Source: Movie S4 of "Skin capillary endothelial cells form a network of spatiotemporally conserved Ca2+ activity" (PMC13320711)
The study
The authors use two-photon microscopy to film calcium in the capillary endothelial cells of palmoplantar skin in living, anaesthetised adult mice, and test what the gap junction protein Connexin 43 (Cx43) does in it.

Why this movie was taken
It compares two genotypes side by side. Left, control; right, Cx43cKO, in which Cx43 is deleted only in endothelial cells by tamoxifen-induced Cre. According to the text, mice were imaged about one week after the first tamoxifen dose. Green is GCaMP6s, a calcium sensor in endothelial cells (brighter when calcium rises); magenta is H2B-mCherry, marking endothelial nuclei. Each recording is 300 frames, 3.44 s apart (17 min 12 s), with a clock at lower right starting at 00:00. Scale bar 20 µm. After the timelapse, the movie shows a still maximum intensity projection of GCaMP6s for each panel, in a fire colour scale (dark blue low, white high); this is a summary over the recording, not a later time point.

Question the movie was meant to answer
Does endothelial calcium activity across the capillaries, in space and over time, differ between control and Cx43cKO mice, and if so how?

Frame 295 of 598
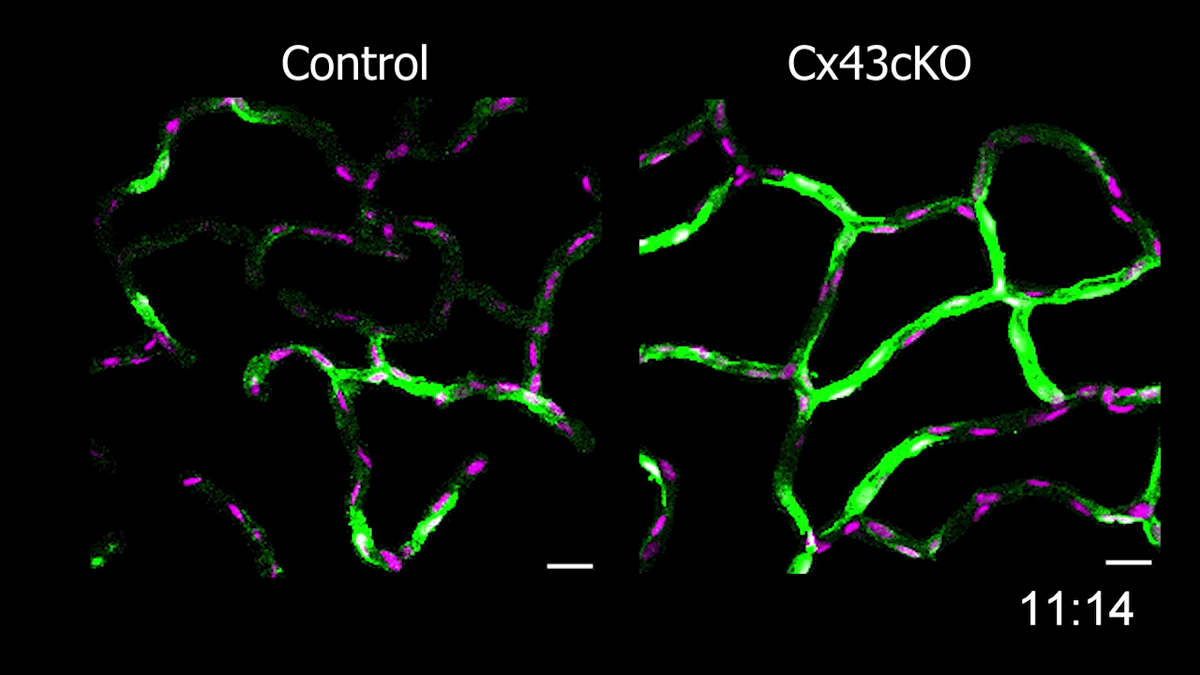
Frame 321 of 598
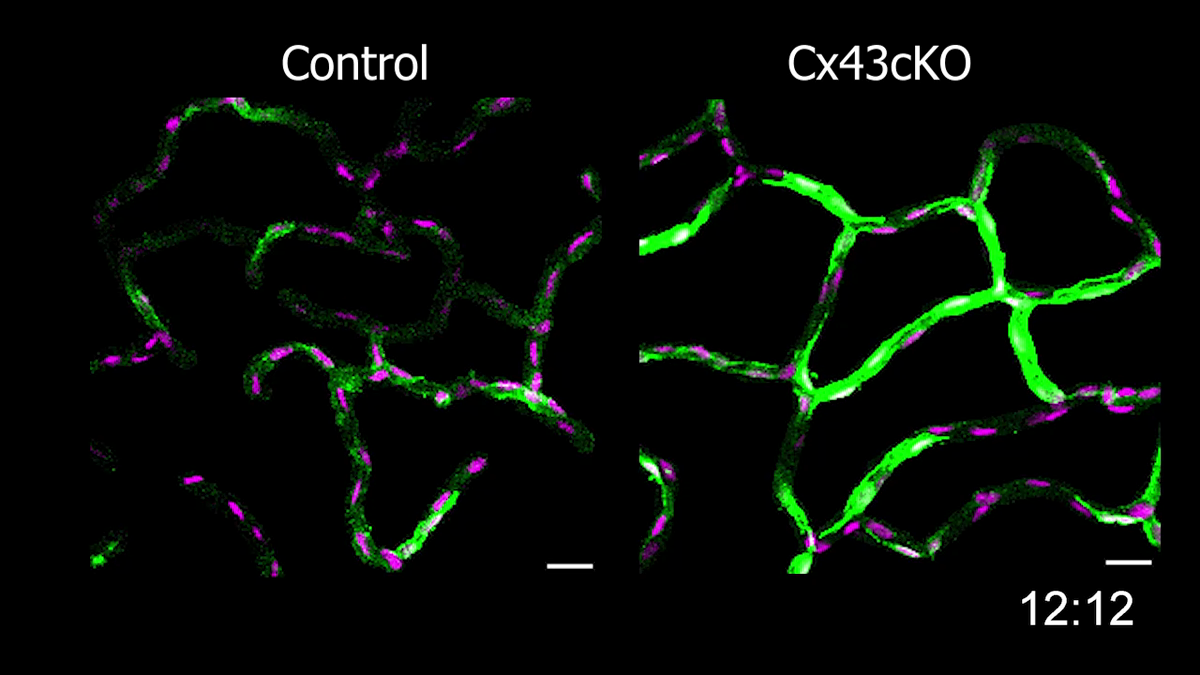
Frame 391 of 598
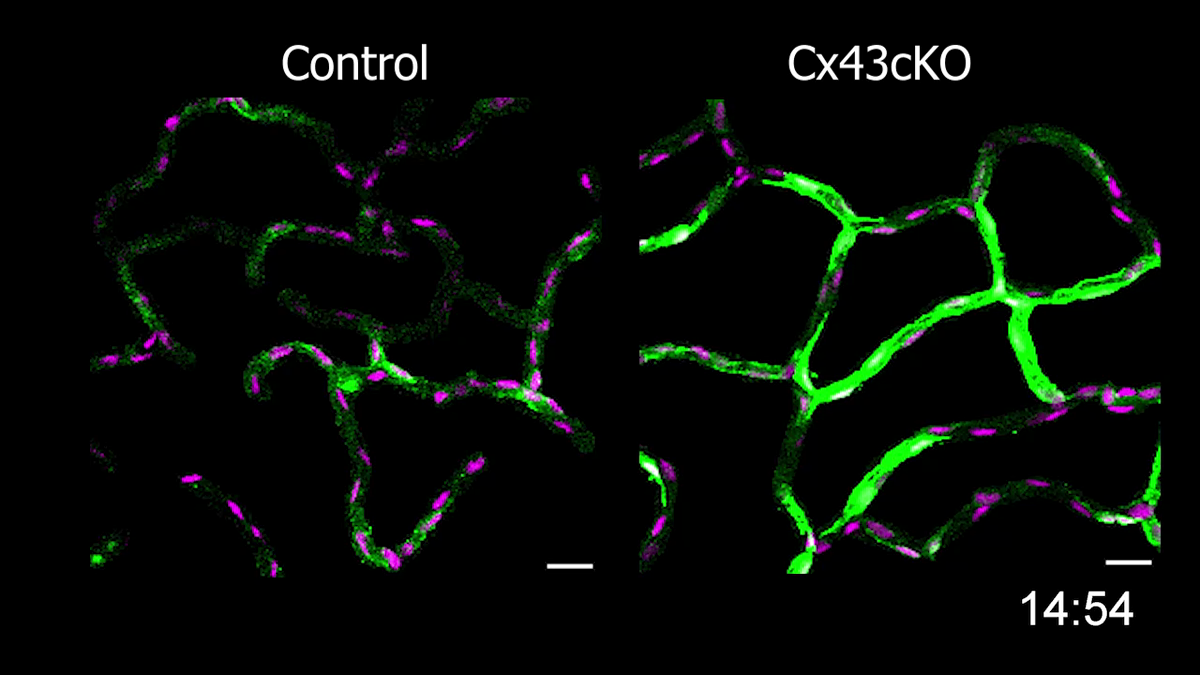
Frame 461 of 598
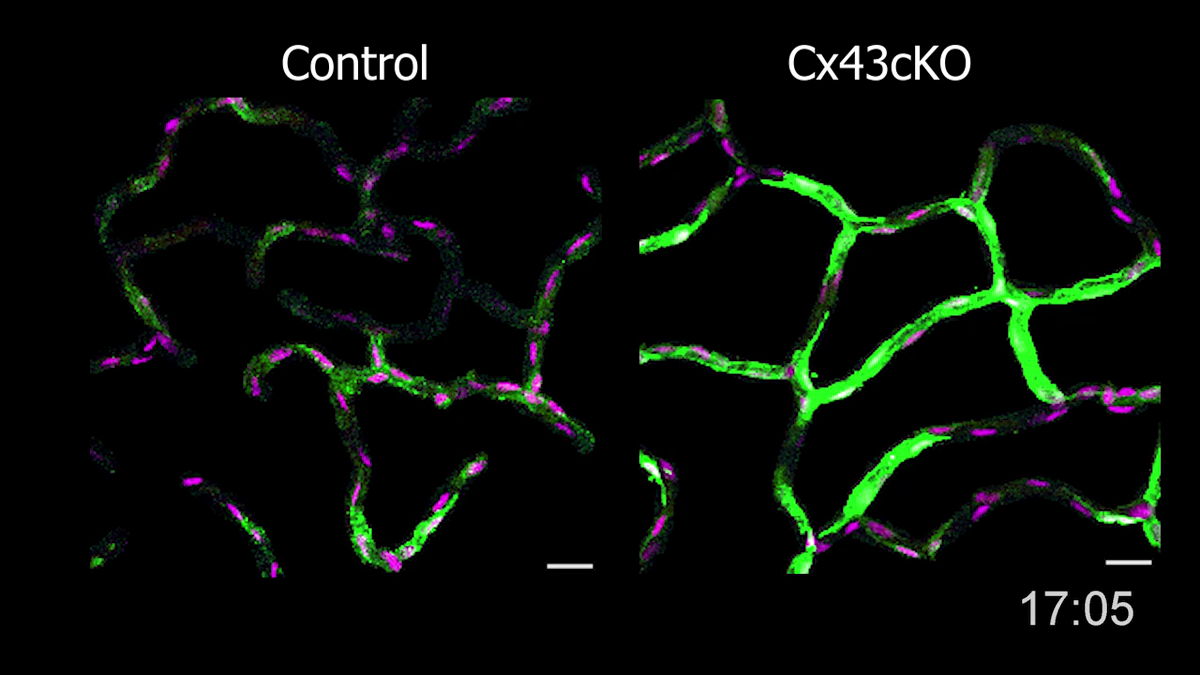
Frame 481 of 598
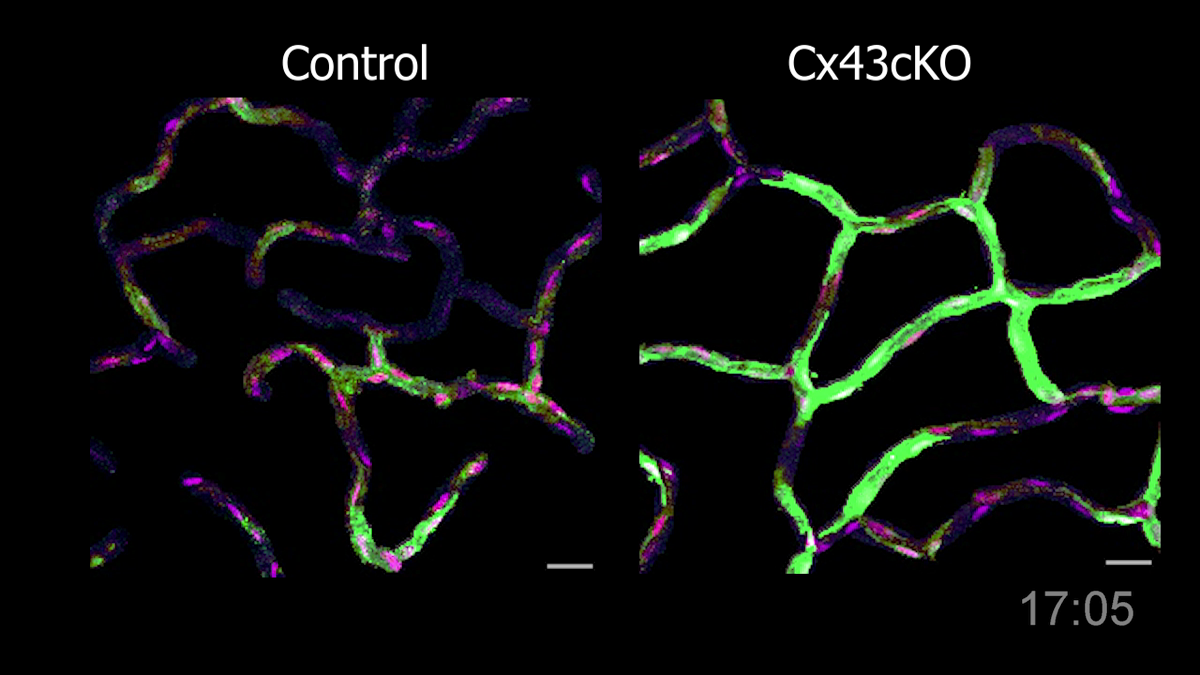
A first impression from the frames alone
A second near-simultaneous rise at scattered control sites, at about 14:54-15:01. Seen: at 14:54 the cell above the lower-left branch and the loop's descending limb are near rest. By 15:01 both are strongly raised, the limb at one of its highest levels in the sheets, and a rounded signal appears at the base of the upper side branch. Long dim stretches separate these sites. The notes describe one such event (11:07-11:10) and do not mention this one. Inference: a recurring shared input such as a flow change, vasomotion or a circulating factor could recruit distant cells. The participants differ partly from 11:10, since the end of the upper-left vessel does not join. That would fit a common input meeting cells in different states of readiness. Coincidence among frequently firing cells remains the main alternative.

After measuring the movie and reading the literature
Three capillary sites light up together by coincidence
In one control mouse three separate spots in the skin capillary network brightened within a few seconds of each other, but so many spots flash so often that chance gives moments like this, and we found no sign of a shared trigger for it.

What cannot be tested comes first: this movie carries no flow signal and its vessels appear masked, so no cause can be shown or ruled out directly. What can be tested is whether the coincidence needs one.

Capillary endothelial cells in resting mouse skin flash with calcium on their own. The first reader saw three separated control sites brighten almost together near 15:01 and suggested a shared input.

The event is real: 3 of 3 sites rise, once, in one recording. The loop's descending limb starts one frame before the left cell and the side-branch base, and all peak within a frame of each other; limb and branch base reach their recording maxima. The rises are local, last several frames and survive re-registration. A one-pixel jitter occurs then, but in 120 of 299 frames overall. The left cell was less quiet than reported, having fired shortly before.

A shared trigger is not supported. Around 15:01, 14 of 84 active segments begin a rise; independently shifted traces reach 15 somewhere in a typical recording. When neighbours are shifted together, over 90% of shuffles contain a window that large. The three named cells alone meet in about 10% of shuffles, before allowing for their selection, and do not correlate outside the event. The larger 11:10 event also fails (p 0.09-0.27).

Evidence against full independence exists. In this recording onset counts vary more than shuffles allow (p 0.001), and local blocks explain only part of it (p 0.011 to 0.061). Pairs 100-200 px apart (about 43-87 um) are slightly raised (x1.06); pairs further apart are at chance (x1.00). Across 10 control-genotype recordings, 4 show a small excess for pairs beyond 200 px. Drift or residual motion could produce this. No one of the 9 recordings from other movies has a burst at p < 0.05; S1 is borderline at 0.062. The neighbour excess, x1.8 here, reaches p < 0.05 in 9 of 10 (not S6 before DMSO), and may partly be fragments of single cells. The test catches 14 added onsets 82% of the time but six only 2%, so a small shared input remains possible.

The paper reports neighbouring cells firing in groups of two to four (Fig 1D,E, S3B) and no relation of control events to local flow (Fig 4C, S7). I found no test of distant coincidence in what I read. The nearest other work I opened, PMC9170162, describes non-local endothelial correlation in agonist-stimulated arteries. Nothing positive is left as new.

Best reading: a real coincidence within chance, about 87% likely for this event only. Apparent bursts in the knockout panel track tissue motion (r 0.54) and should be treated cautiously.

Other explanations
1. Common input (flow, vasomotion, circulating factor). For: near-synchrony within about 7 s; residual onset variance. Against: count within the shuffled range, no recurrence among these sites; in other control vessels the paper finds no relation of individual events to local flow (45 vessels, 148 events, Fig 4C; S7). That is single-vessel flow, so it does not exclude other systemic inputs. About 8%.
2. Conduction between the sites. For: slight excess of paired onsets at 50-200 px. Against: dim vessel between sites in the intervening frames; A-B coincidences at chance. About 3%.
3. Tissue shift or focus change. For: jitter and H2B frame-difference z 1.56 at index 262. Against: rises last 3-6 frames, are local, and survive re-registration. About 2%. The same test finds excess synchrony in the Cx43cKO panel, where onset count follows H2B frame difference (r 0.54; largest burst at z 2.8). That is consistent with motion; a biological part was not excluded.

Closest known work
PMC13320711 (source, opened): same data; neighbour clusters of 2-4 cells reported; distant coincidence not tested in what I read.
PMC9170162 (nearest other paper, opened, passages): scattered clusters of correlated endothelial cells beyond a scrambled null, with small-world links. Differs: agonist-evoked, intact resistance arteries, about 1,000 cells. 
PMC10140546 (opened, passages): Cx43-dependent long-range calcium coordination in mouse epidermal stem cells in vivo. Differs: epithelium, different analysis.
PMC4720519, PMC3531288 (abstract openings in search only): zebrafish endothelial oscillations; waves along cultured endothelial chains.
Left as new: nothing positive. A negative check that this one event is within chance.

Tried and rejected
First clustering script failed, replaced. First cross-movie run ran out of memory, rerun per panel. Global-maximum clustering in S4 control: 4 segments at 262-263, shuffled 95th percentile 5; higher than the shuffled 95th percentile in S1 (7 v 4) and S2 day 1 (4 v 3), which goes against full independence there. At dF/F 0.8, control maximum 14, p 0.095, and 10 at index 262. Cx43cKO excess synchrony (20 segments, no shuffle as large) not pursued because it tracks H2B frame difference and the display is bright to saturation.

